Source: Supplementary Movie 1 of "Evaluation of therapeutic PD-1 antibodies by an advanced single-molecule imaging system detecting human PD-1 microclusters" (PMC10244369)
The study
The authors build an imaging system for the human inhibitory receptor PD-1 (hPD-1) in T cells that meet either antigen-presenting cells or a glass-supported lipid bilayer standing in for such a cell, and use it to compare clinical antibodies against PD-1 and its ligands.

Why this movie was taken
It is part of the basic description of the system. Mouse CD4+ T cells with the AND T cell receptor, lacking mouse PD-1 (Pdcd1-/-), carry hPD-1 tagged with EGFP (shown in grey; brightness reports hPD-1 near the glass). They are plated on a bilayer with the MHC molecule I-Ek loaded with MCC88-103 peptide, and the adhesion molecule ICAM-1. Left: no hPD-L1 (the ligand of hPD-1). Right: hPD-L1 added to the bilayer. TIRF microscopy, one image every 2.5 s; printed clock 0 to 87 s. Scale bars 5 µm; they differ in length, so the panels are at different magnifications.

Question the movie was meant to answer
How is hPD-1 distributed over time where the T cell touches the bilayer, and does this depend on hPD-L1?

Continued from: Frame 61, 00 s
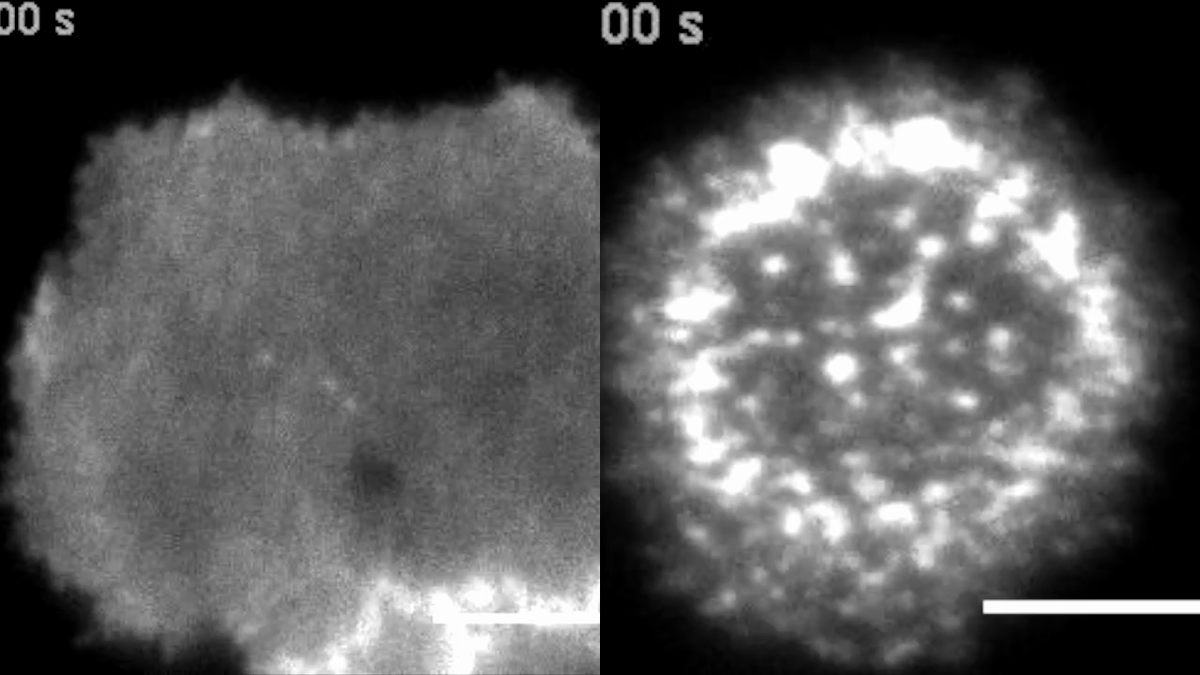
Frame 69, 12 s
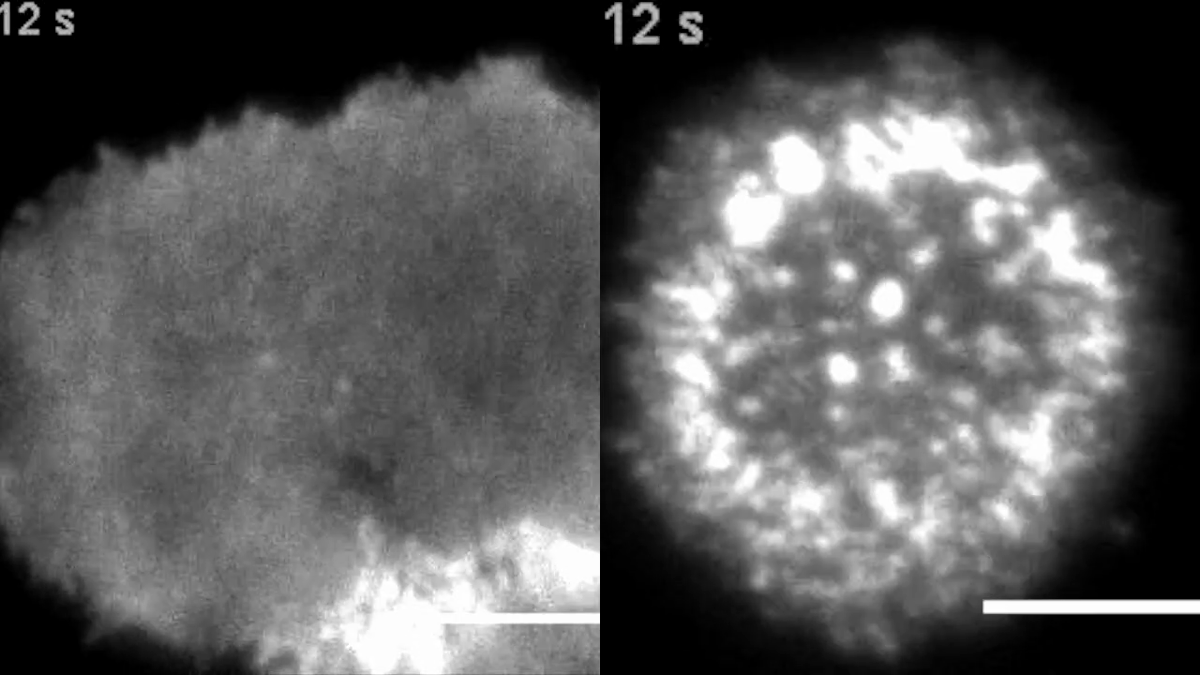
With hPD-L1, the T cell is sorting hPD-1 into a few compact clusters while other assemblies loosen, within a contact of nearly constant size. The inner wedge tightens into a round cluster by 107–112 s, and the neighbouring round one barely moves, whereas several smaller interior puncta dim. At the margin, one assembly resolves into two dense aggregates as the patches beside it rejoin into a thick band. On the opposite side, separate puncta give way to a finer, hazier mesh. Clusters along one flank repeatedly join and fray within seconds, so local assembly is unstable, probably from cytoskeletal forces and changing membrane apposition acting on ligand-bound receptor. Two persistent inner clusters still do not make a single central accumulation.

Without hPD-L1, the main cell shifts its footprint: one side advances, an adjacent corner withdraws, and the concave margin fills before a lobe extends. Its hPD-1 stays nearly even, with only faint spots that do not grow. The dark patch becomes shallower and irregular, supporting membrane lifting, and the neighbour's bright border pushes further in, probably overlap.

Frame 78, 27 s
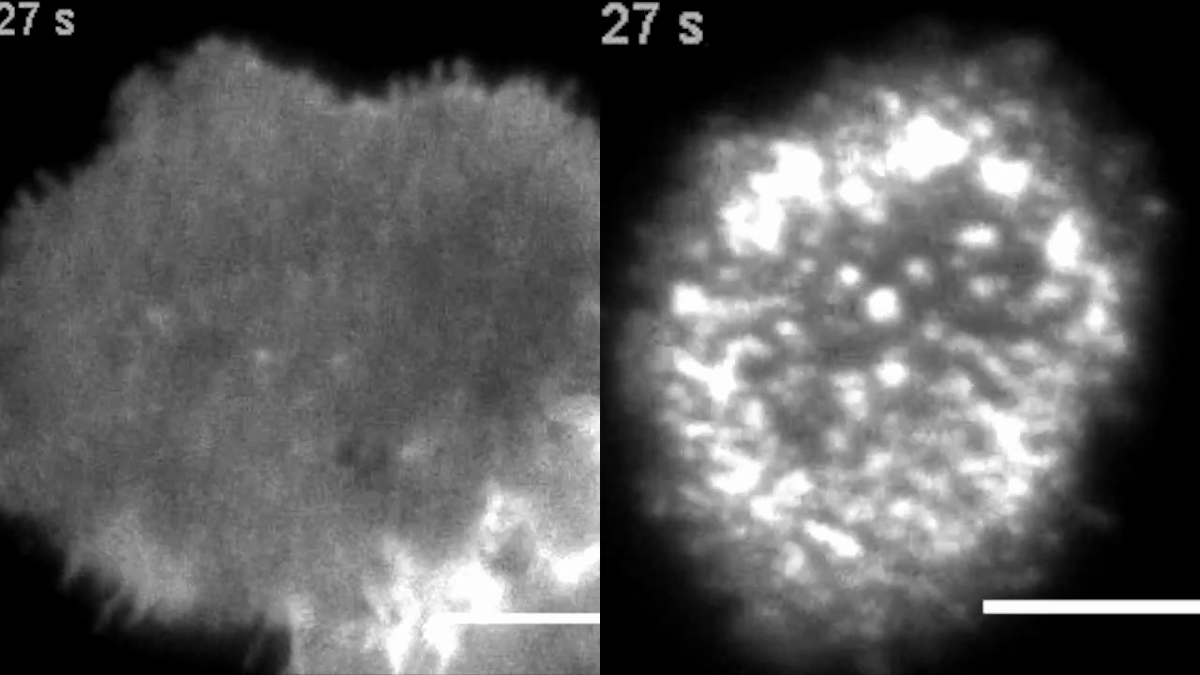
With hPD-L1, the T cell keeps one stable inner hPD-1 cluster while reworking most of the others. The round cluster that condensed from the wedge stays compact and nearly in place, though it slowly shrinks. Its round neighbour, however, stretches from about 115 s, comes up against a smaller cluster by 125 s and largely fades by 127 s. It may have partly fused with that cluster, though membrane lifting or ligand unbinding could also explain the loss. The thick marginal band splits into separate aggregates, and a hooked cluster just inside it condenses into a compact spot by 115–117 s. In the opposite half, hPD-1 forms short streaks and chains, and about three-quarters of the outer clusters that can be followed now drift inward, which suggests that retrograde cytoskeletal flow is again dragging them. The middle is still dimmer than the ring around it.

Without hPD-L1, the main cell pushes out a broad lobe from about 117 s and withdraws its opposite margin, leaving fibres. Its hPD-1 stays nearly even; the few faint spots remain weak. The neighbour's bright border becomes patchier, probably as overlap changes.

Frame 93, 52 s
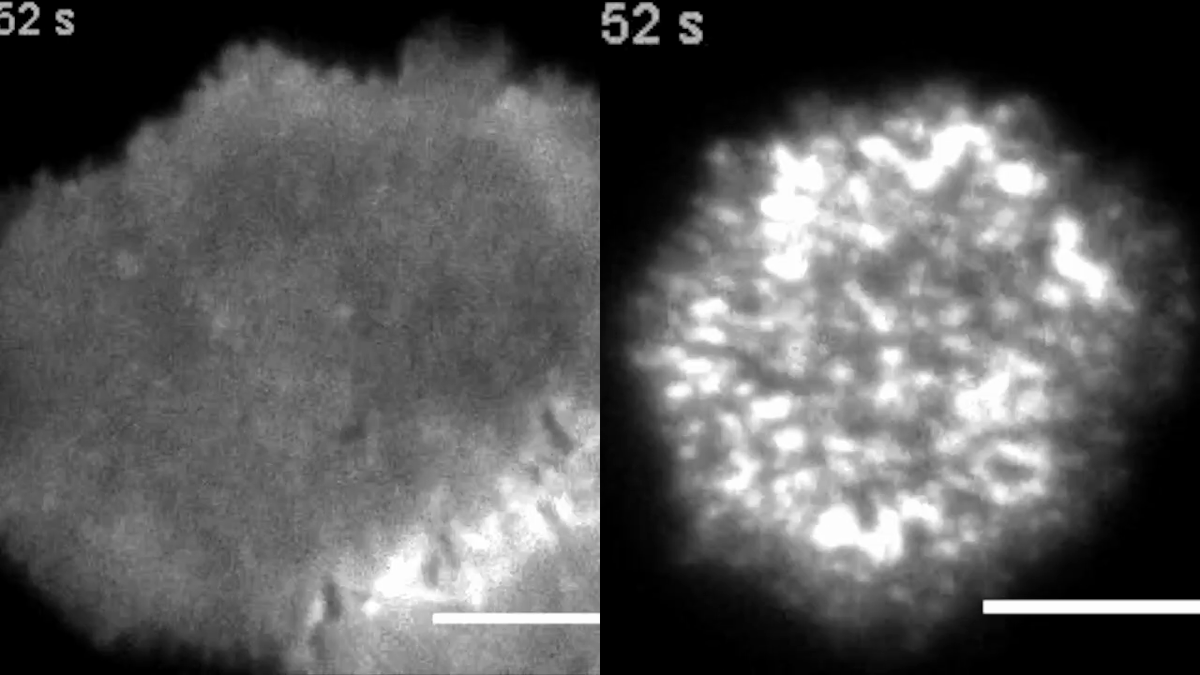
With hPD-L1, the T cell dismantles its last durable inner hPD-1 cluster while a shifting mesh of small ones fills the middle of the contact. The round central cluster shrinks further from about 135 s, elongates by 145 s and is a thin, dim streak by 150–152 s, so its stability was only temporary. Cytoskeletal pulling probably draws it out as bound receptor is lost, though membrane lifting could also dim it. Small puncta and short chains now occupy much of the formerly sparse interior, and most outer clusters that can be followed drift inward, so slow centripetal transport probably supplies them alongside local capture. Along one flank, aggregates line up into a thick column by 150 s; the neighbouring arch bridges, then breaks into a wavy band, and new aggregates condense at the opposite margin. The contact shrinks by nearly a tenth as its edge draws in, yet no single central cluster forms.

Without hPD-L1, the main cell fills its concave margin, extends spikes and then a lobe, and fills in between its retraction fibres. Its hPD-1 stays nearly even, and the dark patch largely disappears, as expected if lifted membrane re-attached.

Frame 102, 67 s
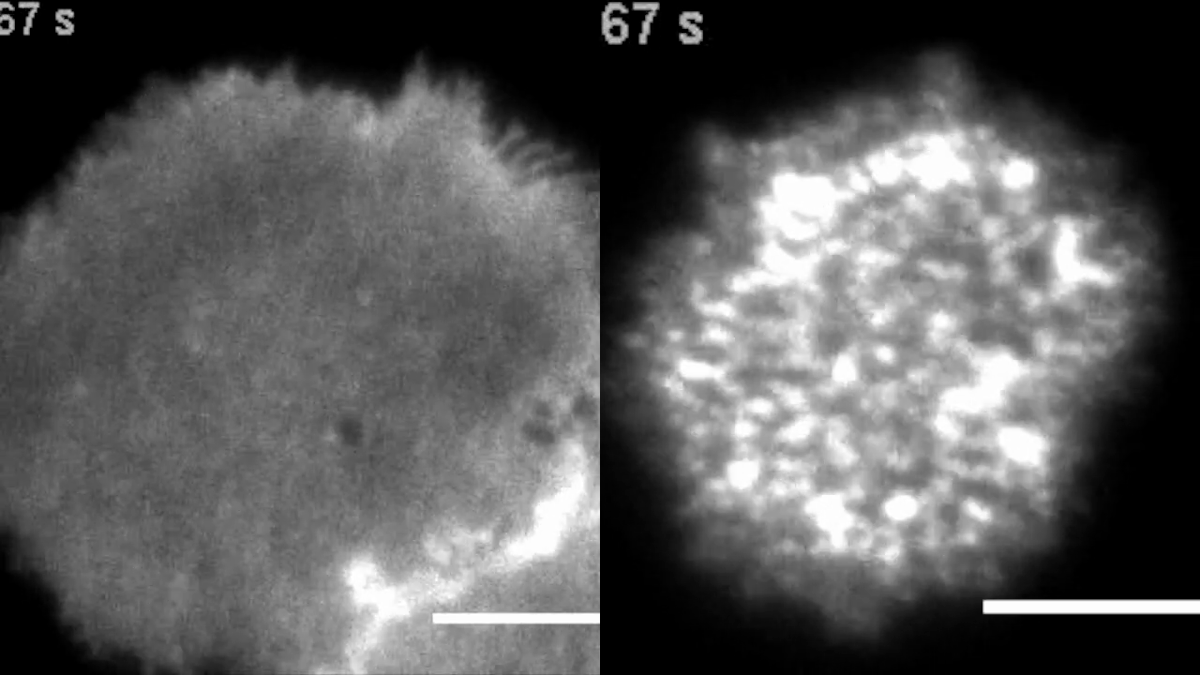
With hPD-L1, the T cell compacts its loose marginal hPD-1 assemblies into denser clusters, largely in place, while smaller outer clusters keep drifting inward. By 157 s the flank column joins the wavy band as a near-continuous arc. The column then condenses into one dense aggregate, while the band beads into separate clusters by 167 s. A ring on the opposite flank has closed into a compact spot beside an elongated assembly, as another marginal aggregate splits. Short radial streaks at one margin, clearest around 155–160 s, shorten into puncta. About three-quarters of the outer clusters that can be followed move inward, at roughly 10–20 nm/s, so slow transport, probably on retrograde actin flow, runs beneath this local turnover; TCR clusters in primary T cells are reported at about 40 nm/s (PMC12936205). Dim protrusions probe past the clusters as another side of the rim retracts.

Without hPD-L1, the main cell fills one margin and withdraws another, leaving fibres from about 157 s, yet its hPD-1 stays nearly even. The dark patch reopens in the same place, so any re-attachment was temporary; a local obstacle or bilayer defect is also possible. The neighbour's bright border narrows to a seam, probably as overlap decreases.

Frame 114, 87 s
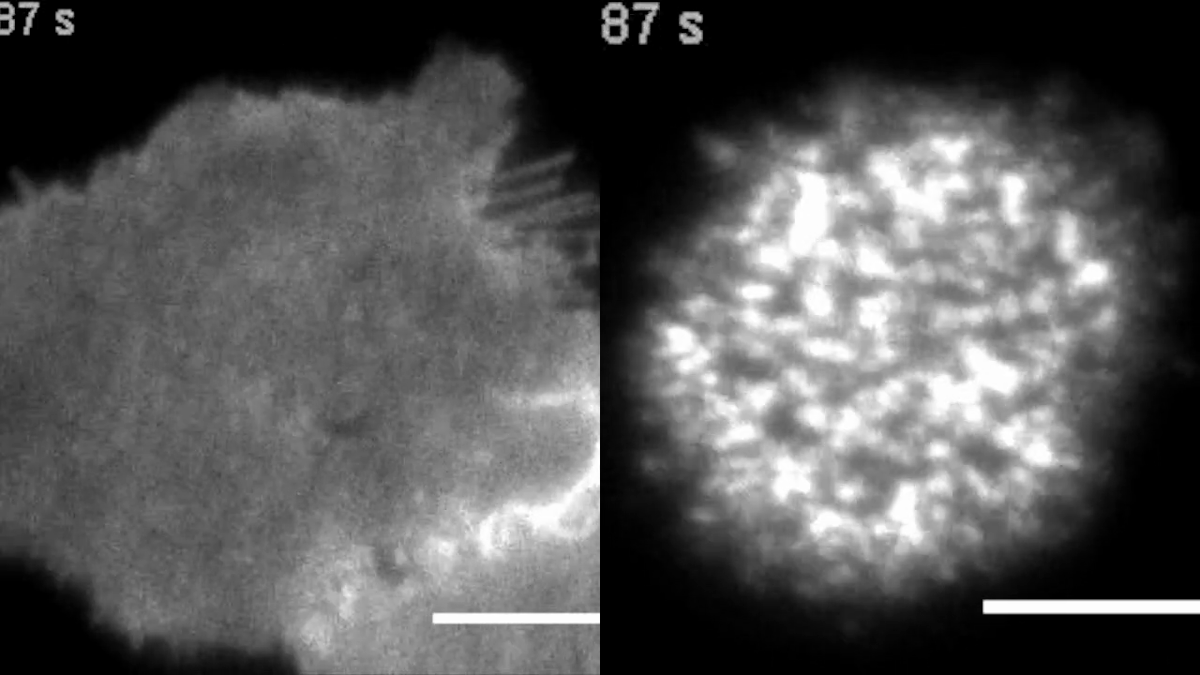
With hPD-L1, the T cell loosens most of the dense marginal hPD-1 aggregates it had just compacted, so that condensation was temporary too. By 175 s much of the contact holds a mesh of short streaks and chains, many roughly parallel at 175–180 s, which becomes coarser and less aligned by 187 s. One flank aggregate persists, reshaped into a compact bar. Shared cytoskeletal flow or membrane ruffling could align clusters this way. Slow inward drift continues, and the once dim middle is now about as bright as the ring around it, though its hPD-1 is spread through the mesh rather than packed into one central cluster. The footprint rounds as its protrusions withdraw, and a dim rim spreads on one flank.

Without hPD-L1, the main cell extends a blunt lobe while adjacent margins retract, exposing longer fibres. The dark patch fades to a shallow crescent, and a rounded fold appears at the neighbour's border, probably overlap. Its hPD-1 stays nearly even throughout this remodelling. In these two cells, then, microclustering accompanies hPD-L1; antigen and ICAM-1 alone do not produce it.

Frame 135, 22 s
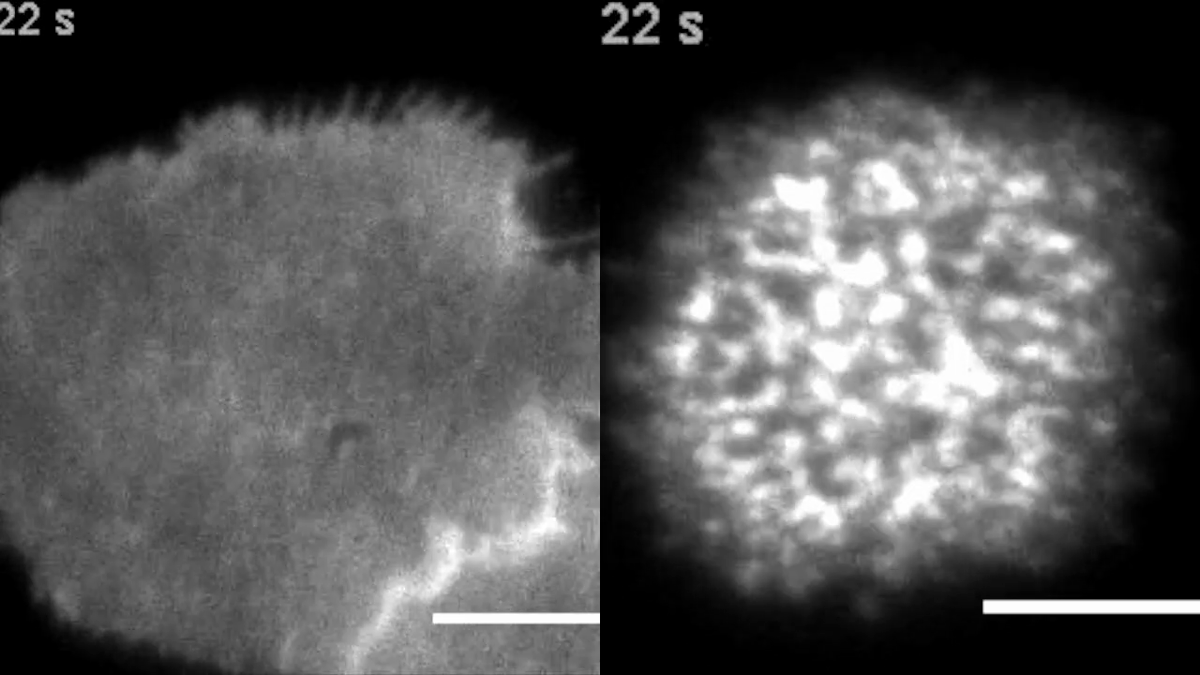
With hPD-L1, the T cell regathers some of its hPD-1 mesh into rounder, denser inner clusters, and its middle becomes slightly brighter than the surrounding ring. The bar-shaped flank aggregate compacts by 192 s, loosens, and is a short marginal block by 222 s. From about 205 s, clusters along the same flank form chains and partial rings around dim gaps, while several round clusters stand out near the middle by 215–222 s. An off-centre inner aggregate changes shape and creeps inward by about 0.4 µm, so some assemblies outlast the surrounding turnover. Over four-fifths of the outer clusters that can be followed also drift inward, probably on retrograde actin flow. In earlier work on similar bilayers, mouse PD-1 microclusters likewise migrated toward the centre and built a central cluster (PMC8121797); here no single one has formed. A dim rim surrounds the clusters.

Without hPD-L1, the main cell broadens its blunt lobe until about 200–205 s, then withdraws that margin, leaving a fringe of fine fibres by 222 s; another side retracts and re-advances. The dark patch comes and goes in place, and the neighbour's bright border narrows to a seam, probably overlap. Its hPD-1 remains nearly even.

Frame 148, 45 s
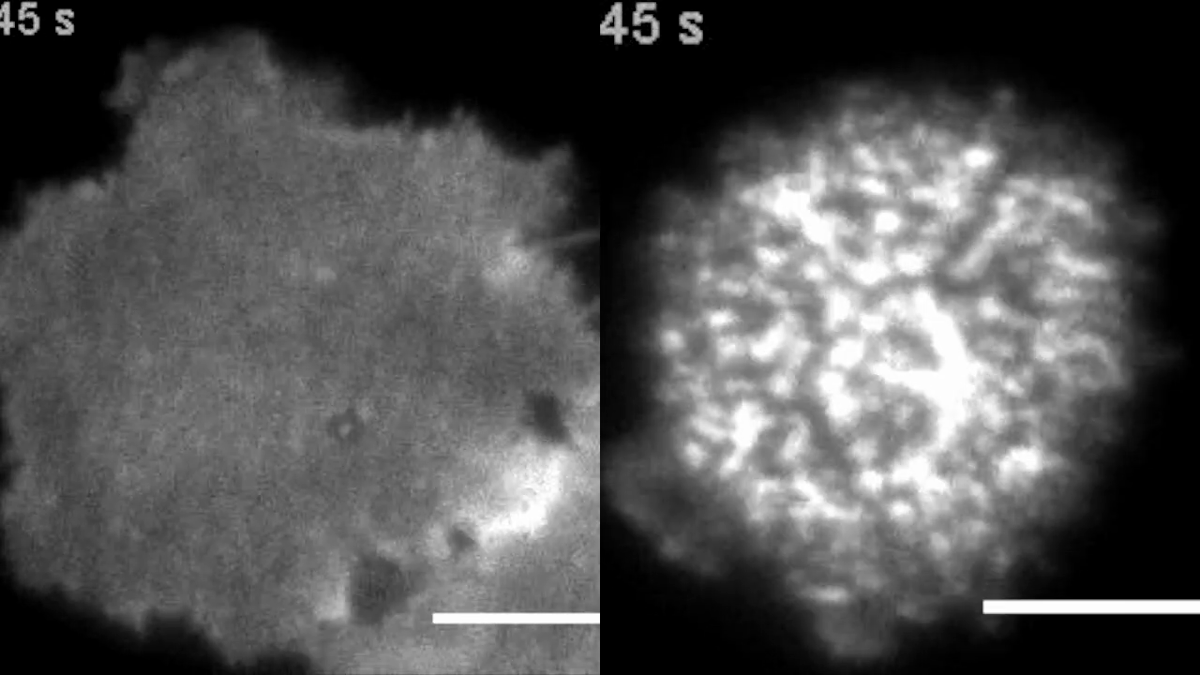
With hPD-L1, the T cell enlarges one inner hPD-1 assembly while probing the bilayer with new membrane. The persistent off-centre aggregate branches by 230–232 s, lies beside a ring of clusters at 237 s and forms a thick, curved mass by 245 s. Ligand capture, fusion and continued slow inward drift of outer clusters probably feed it. The middle is now modestly brighter than the ring around it, but most hPD-1 remains in the surrounding mesh, so central accumulation is only partial. By 245 s a dim lobe has spread beyond the clusters, its hPD-1 almost entirely diffuse. This repeats the early rim and fits membrane too new to have trapped much receptor. A dark cleft opening across another flank probably marks lifted membrane.

Without hPD-L1, the main cell pushes out a lobe from about 237 s, fills in its fibre fringe and advances into its concave side, yet its hPD-1 stays nearly even. The neighbour's seam breaks up from 230 s as dark gaps open along it, probably where membranes separate or lift. The recurrent dark patch becomes a small ring, perhaps membrane re-attaching at its centre.

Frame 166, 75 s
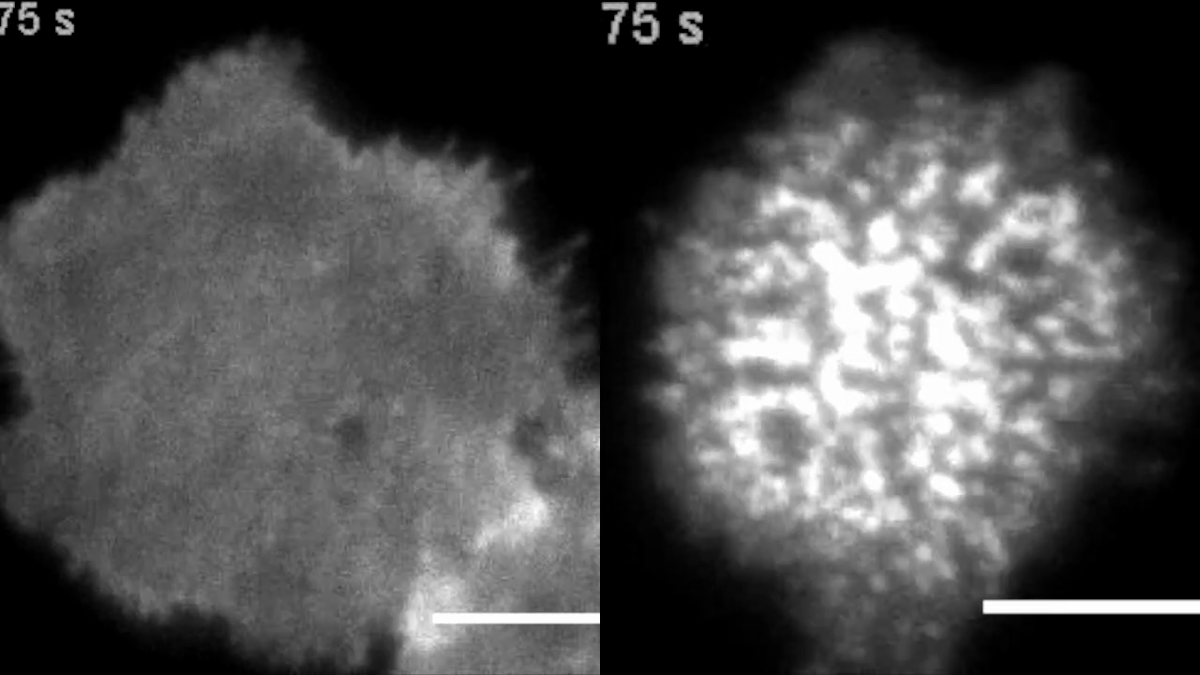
With hPD-L1, the T cell keeps its large hPD-1 mass until about 262 s, then draws it out as clusters join into a broader inner network. The curved mass condenses into a compact one by 247–252 s, spreads at one end by 262 s and is a streak beside short bars by 267–270 s. Over the same seconds, bright clusters join in a branching chain near the middle, thicker by 275 s, while short bars point inward on one flank and rings enclose dim gaps on both. Ligand capture, fusion and continued inward drift could all contribute. This is the strongest inner bias so far, over a third of the signal lying in the innermost quarter of the contact, but the chain remains irregular and many clusters lie outside it. The dim lobe seen at 245 s becomes granular by 250–255 s as it joins the footprint, supporting rapid capture in new membrane. Fresh lobes, again mostly diffuse, appear at opposite margins by 275 s.

Without hPD-L1, the main cell narrows one lobe into a point, then broadens it again, and retracts an adjacent margin, leaving fibres. Its hPD-1 stays nearly even. The recurrent dark patch fades and returns in place, while gaps along the neighbour's seam close and partly reopen, probably from changing membrane apposition.

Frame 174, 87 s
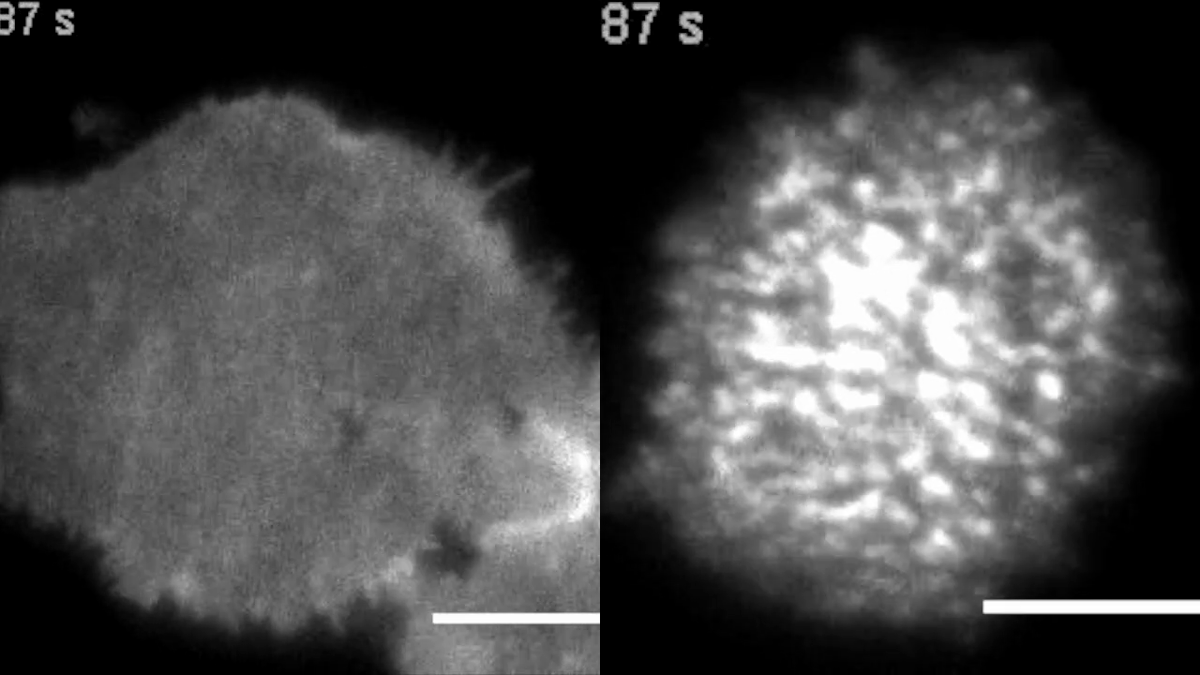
With hPD-L1, the T cell condenses part of its branching inner chain into one dense hPD-1 aggregate while losing the rest. The aggregate thickens by 82 s and becomes compact and star-shaped by 87 s. A hooked cluster beside it persists until 85 s, then breaks into short bars. On that side, the ring around a dim gap dissolves into fine, roughly parallel streaks, probably aligned by cytoskeletal flow or ruffling. The aggregate lies near the middle, about a fifth of the contact radius from its centre, and the middle is now clearly brighter than the ring around it. Many separate clusters remain, so central collection is advanced but incomplete. The fresh lobes largely retract, one down to a narrow process, while small puncta reach the membrane at its base, as expected if new membrane soon captures ligand-bound receptor.

Without hPD-L1, the main cell rounds off its pointed lobe by withdrawing the tip and filling the adjacent notch, yet its hPD-1 stays nearly even. At the neighbour's border, a bright arc bulges toward that cell from 85 s, probably the main cell's edge pushing over or under it, while a dark gap opens alongside, probably membranes separating. A faint outlying patch at 87 s may be a new foothold.

